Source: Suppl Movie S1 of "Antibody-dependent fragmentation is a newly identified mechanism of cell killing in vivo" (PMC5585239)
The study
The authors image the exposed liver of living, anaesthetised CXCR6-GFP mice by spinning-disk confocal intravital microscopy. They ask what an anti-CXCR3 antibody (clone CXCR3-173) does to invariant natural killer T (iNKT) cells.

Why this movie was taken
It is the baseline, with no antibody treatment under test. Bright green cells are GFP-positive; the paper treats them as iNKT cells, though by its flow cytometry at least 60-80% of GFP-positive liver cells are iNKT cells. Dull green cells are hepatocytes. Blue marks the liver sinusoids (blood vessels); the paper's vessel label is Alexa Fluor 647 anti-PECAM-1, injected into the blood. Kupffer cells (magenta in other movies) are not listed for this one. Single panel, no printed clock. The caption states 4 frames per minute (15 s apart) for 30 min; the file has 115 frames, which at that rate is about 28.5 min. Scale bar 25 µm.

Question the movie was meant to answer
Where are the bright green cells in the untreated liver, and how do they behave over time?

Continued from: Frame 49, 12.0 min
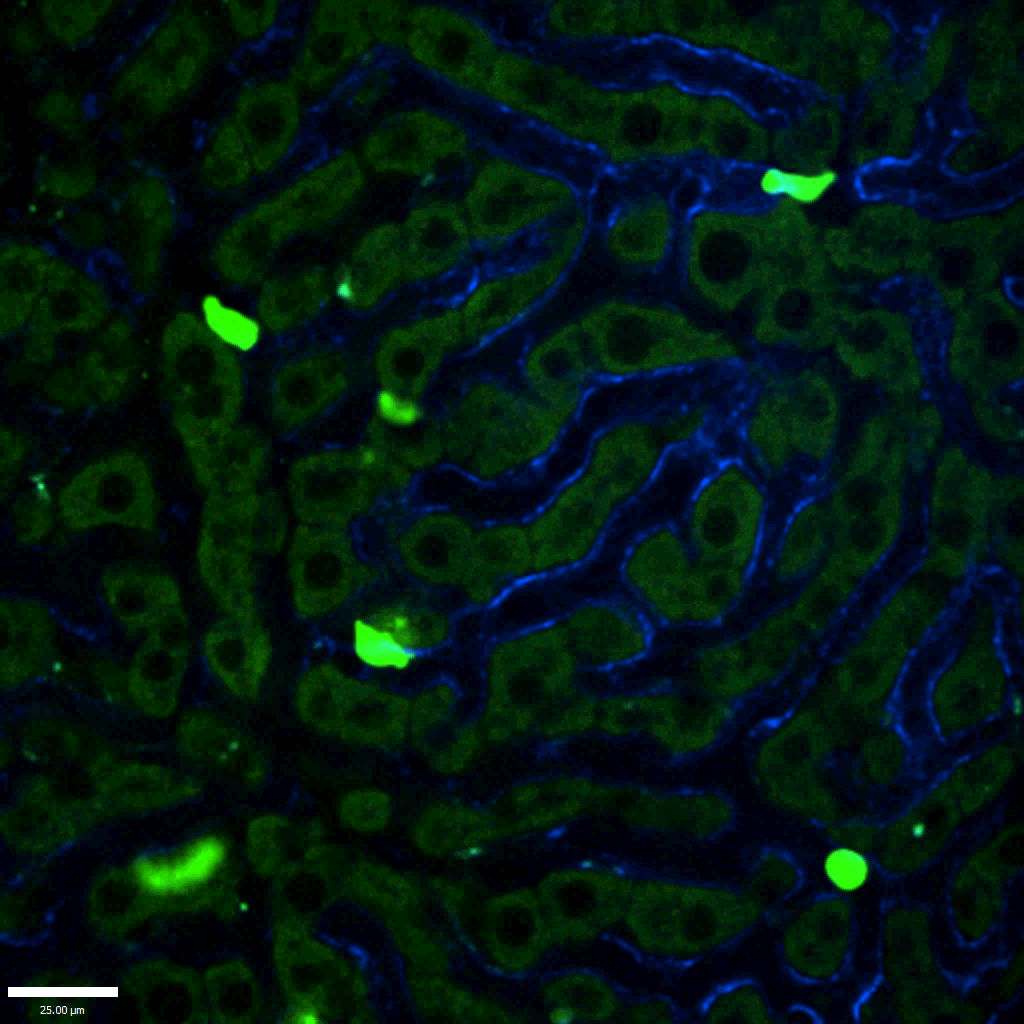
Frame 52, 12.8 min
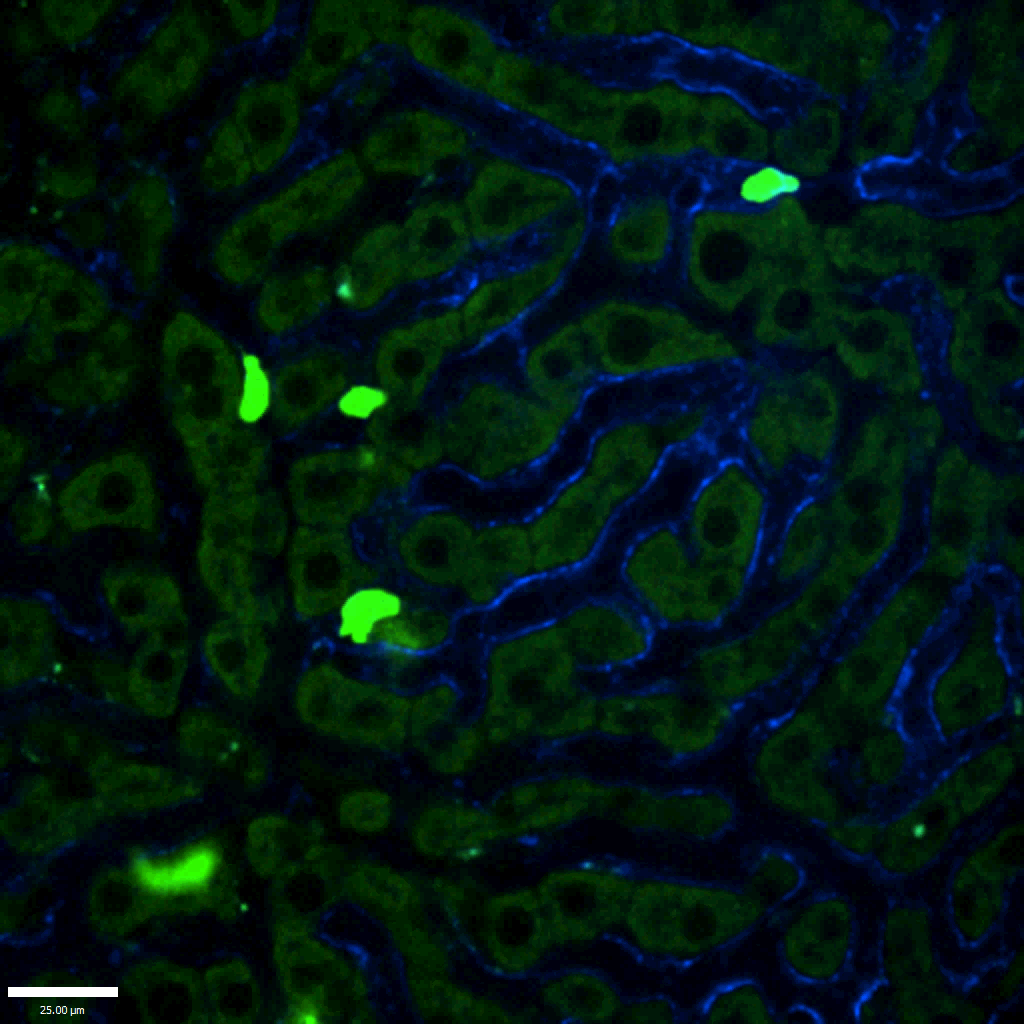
The liver shows both kinds of GFP-bright cell traffic here: carriage by blood and self-driven crawling. The round cell at the lower-right junction has left by 12.2 min, and a matching round cell sits about 55 µm along the connected sinusoid, then is gone by 12.5. If they are the same cell, it covered more than 200 µm/min, so my suggested arrest was at most a brief hold before flow swept it on, though two separate cells are possible.

The crawlers are far slower and deform as they go, but their pace is not fixed. The upper-left cell bursts as it completes its turn: it covers 7 µm in the first 15 s (28 µm/min), then slows to about 18 µm/min as it elongates between hepatocytes, advancing about 16 µm in all. Its rear keeps up, so the whole cell really moves. The central cell sharpens again, so its earlier blur was a change of depth. The middle cell makes the turn it seemed to be sampling: its front hooks around a hepatocyte's end while its rear lets go of the PECAM-1-lined wall. The upper-right cell shortens as its tapered rear draws in. The bent lower cell still lingers.

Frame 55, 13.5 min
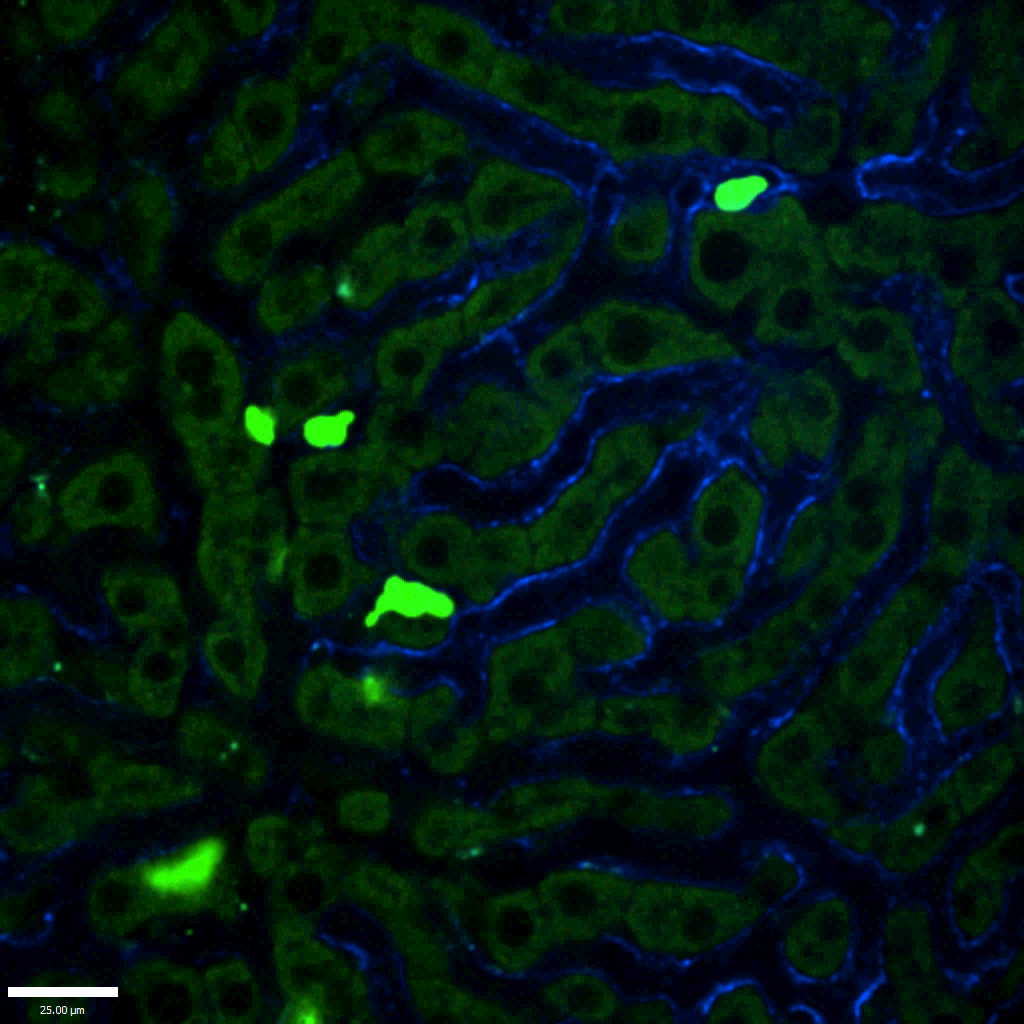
Two GFP-bright crawlers converge, showing that patrol routes can meet without the cells stopping. The upper-left cell moves down its passage, bends an end toward a side branch at 13.2 min, then shortens from about 15 to 10 µm, probably slipping partly out of plane. The central cell approaches at about 13 µm/min with a knob trailing. Their gap narrows from about 16 to 6 µm, but they do not touch; a chance meeting is as likely as attraction.

The middle cell rounds the hepatocyte's end and pushes along its opposite face, back toward the PECAM-1-outlined sinusoid. It reaches about 20 µm long with a thin tail. The upper-right cell advances at about 9 µm/min, uncovering labelled endothelium behind it.

The deep cell starts to travel again. Its haze, parked under the same hepatocyte since about 9.8 min, stretches across beneath the middle sinusoid by 13.2 min and is a blurred patch on the far side at 13.5. It probably crawls through a vessel passing below this one, so a cell lost from focus need not have stopped for good.

The lower cell reshapes almost in place, extending one corner.

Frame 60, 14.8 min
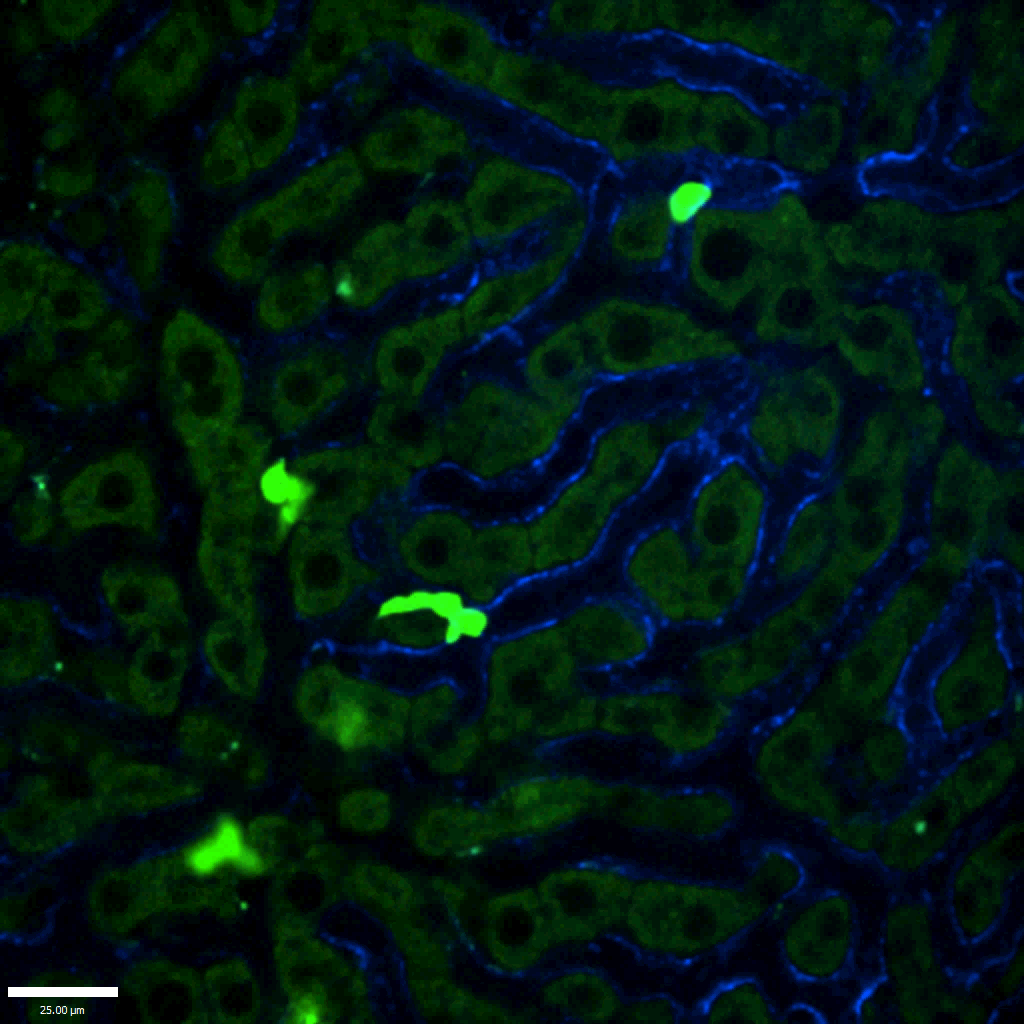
Crawlers now meet head-on. The central GFP-bright cell turns into the passage between hepatocytes at about 12 µm/min, while another, softer-edged cell emerges from a faint profile and climbs the same passage at about 10 µm/min. By 14.8 min their profiles touch or overlap; one optical section cannot show membrane contact, and the softer outline suggests the climbing cell lies slightly deeper. A shared narrow channel would bring them together without attraction. The upper-left cell shrinks to a speck and disappears, supporting its exit from the plane.

The middle cell regains the PECAM-1-outlined sinusoid. Its front forks around the hepatocyte's tip, one lobe entering the lumen and the other reaching back along the opposite face. It stretches to about 25 µm with a thin tail, probably because two fronts pull before the rear releases.

The upper-right cell shortens and tilts into a side branch. The lower cell ends its lingering, advancing about 10 µm before becoming three-armed. The blurred patch of the deep cell moves on away from the sinusoid and fades, so that cell is still travelling at depth.

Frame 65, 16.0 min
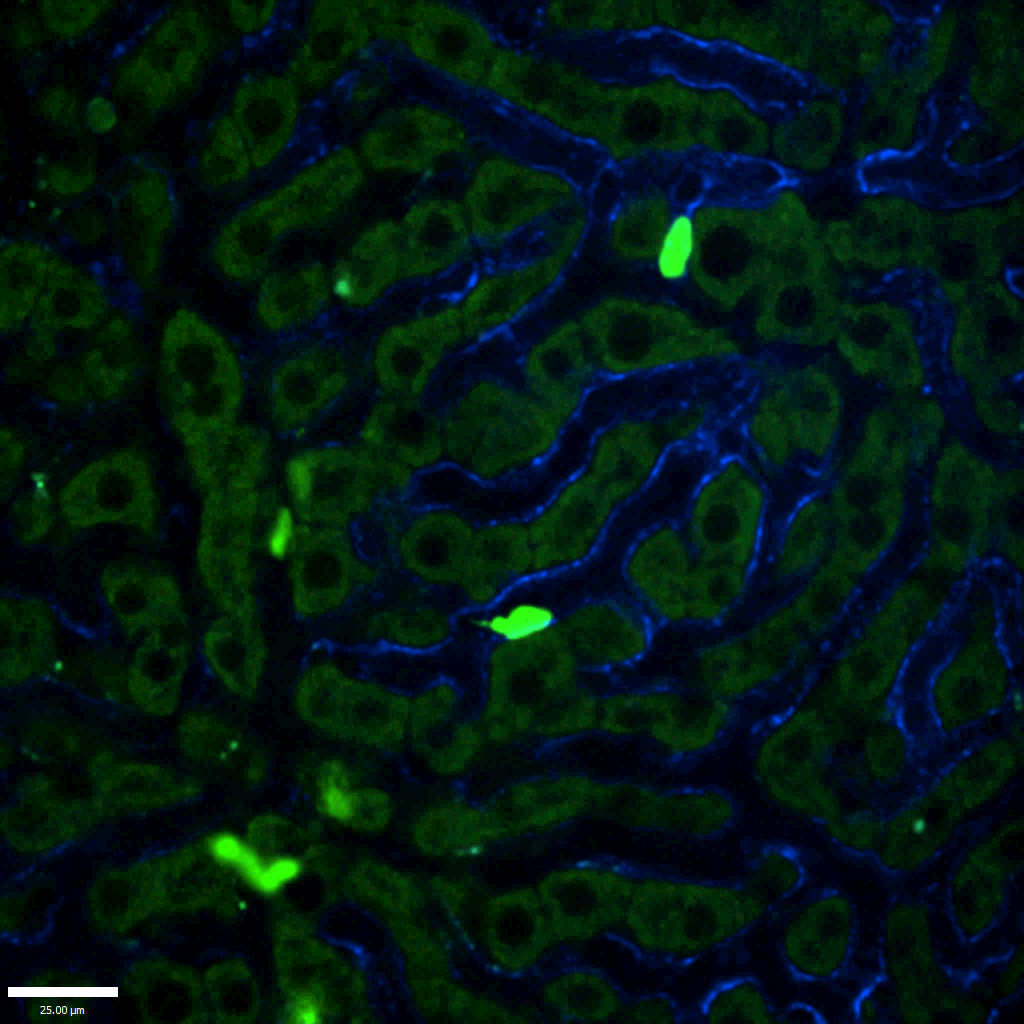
The middle GFP-bright cell resolves its forked front: the lobe inside the PECAM-1-outlined sinusoid wins. The back-reaching lobe is absorbed by about 15.5 min, and the rear lets go of the hepatocyte's far face, shortening the cell from about 25 to 15 µm with a thin thread behind. Its front advances about 12 µm/min, so the rear catches up faster, probably by myosin contraction.

The head-on pair overlaps as one compact profile with a soft haze at its edge, then separates to about 14 µm apart. The sharp profile continues down the passage and the hazy one lies up and to the side, so each keeps the direction and the focus it had before meeting. They most likely passed at slightly different depths, although reversal is not fully excluded. Either way, the encounter did not arrest them.

The upper-right cell elongates to about 14 µm as it enters the side branch at 9 µm/min, uncovering a PECAM-1-lined mouth that supports an intravascular route. The lower cell withdraws one arm, then bends along another.

The blurred patch reappears about 18 µm further on and sharpens, so that cell probably dipped deeper and is now returning.

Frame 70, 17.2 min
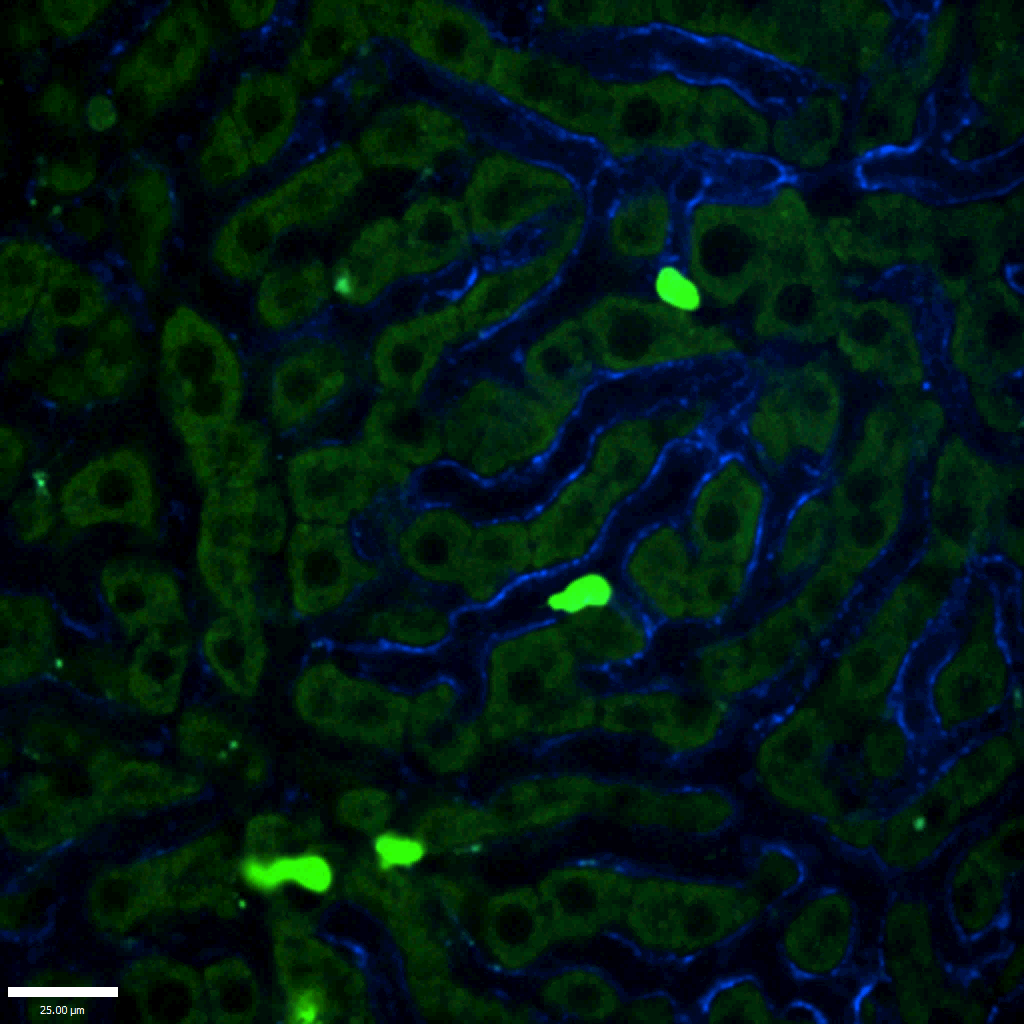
The lower GFP-bright cell settles its competition between fronts. It draws in its old rear arm, straightens from a bent shape into a rod about 20 µm long with a swollen leading end, and advances about 8 µm (6-7 µm/min). Its lingering therefore looks like a failure to commit to one front rather than a loss of motility.

The blurred cell does come back into focus, as I suspected. Its haze slides around a hepatocyte, sharpens into irregular lobes at 17.0 min, and is a compact body about 12 µm long by 17.2, about 18 µm further on. It probably climbed through a sinusoid slanting past that hepatocyte. Its haze can be followed back to the cell that sank out of focus earlier, so one patroller probably made a long detour at depth.

The middle cell holds about 12 µm/min inside its PECAM-1-lined lumen, and its tail thread shortens to a knob, consistent with completed rear release. The upper-right cell leaves the side branch at about 8 µm/min, exposing labelled walls behind it, then shortens and tilts at the next junction, probably starting another turn.

Both cells of the head-on pair fade by 16.8 min. The sharp one keeps moving down the passage as it goes, as expected if they had passed each other.

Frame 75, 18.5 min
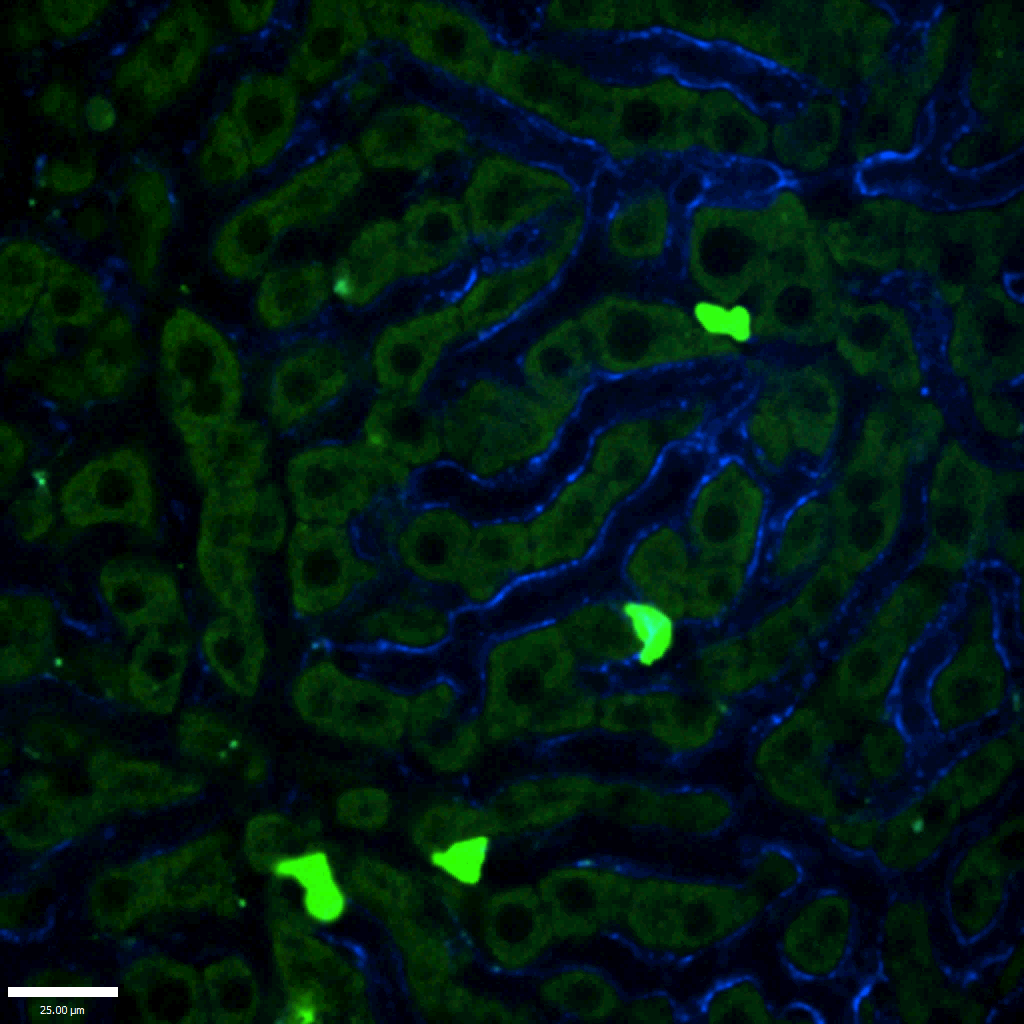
All four GFP-bright crawlers are negotiating turns or branches, and they keep moving while they reshape. The middle cell reaches a fork in its sinusoid and takes the branch that curves round a hepatocyte's end. Its front bends first, at about 17.5 min, and its rear thread is drawn in by 18.0, giving about 14 µm/min overall. By 18.5 min it is a crescent overlapping a PECAM-1-labelled wall, probably because it lies flattened against curved endothelium, though the optical section also mixes nearby depths.

The lower cell swings its front through nearly a right angle toward the mouth of a labelled sinusoid while its rear withdraws about 8 µm. Its centre advances at only 5-6 µm/min, and this time one front stays dominant.

The newly emerged compact cell lengthens, then advances at about 12 µm/min and broadens into a triangle where passages diverge, perhaps probing two routes. The upper-right cell does start the turn I suspected, bending between hepatocytes at about 10 µm/min.

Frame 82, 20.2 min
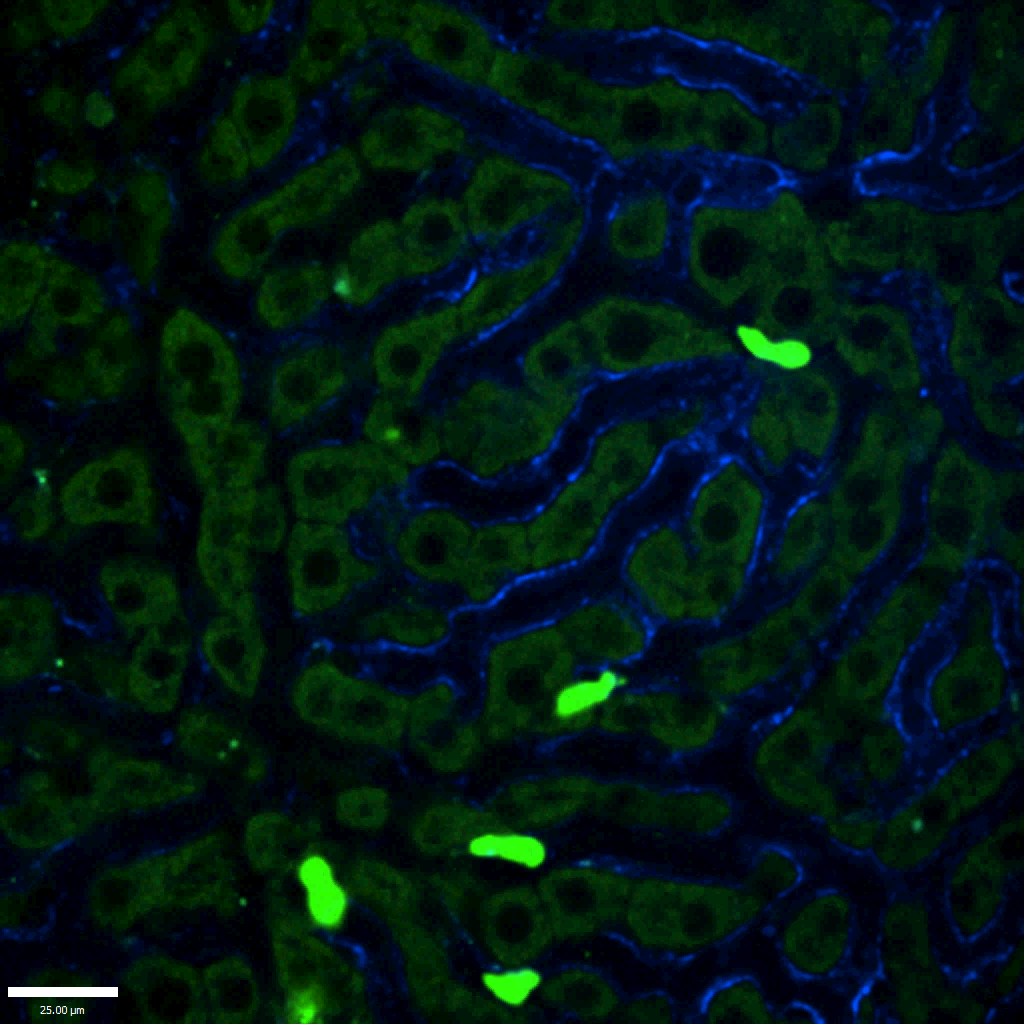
The branch-probing GFP-bright cell commits to one route, and a fifth patroller joins it. The triangular cell holds all three corners with little travel until about 19.0 min, then extends one along the sinusoid while the others draw in. It stretches into a 17 µm rod and moves at about 7 µm/min into a dark lumen facing a PECAM-1-labelled wall. This supports competing fronts, with one probably winning the actin machinery.

The middle cell keeps about 11 µm/min around the hepatocyte's end, uncovering curved PECAM-1-lined endothelium, so its crescent shape did fit a curved vessel. It straightens with a small knob trailing. The upper-right cell elongates to about 17 µm at 7-8 µm/min.

The lower cell withdraws its side arm by about 19.0 min, then barely advances, so even a single dominant front can stall, perhaps at a narrow sinusoid mouth.

The new cell grows from a speck at 18.8 min to a 13 µm body while moving sideways, suggesting it crawled up from another depth rather than arriving in the blood.

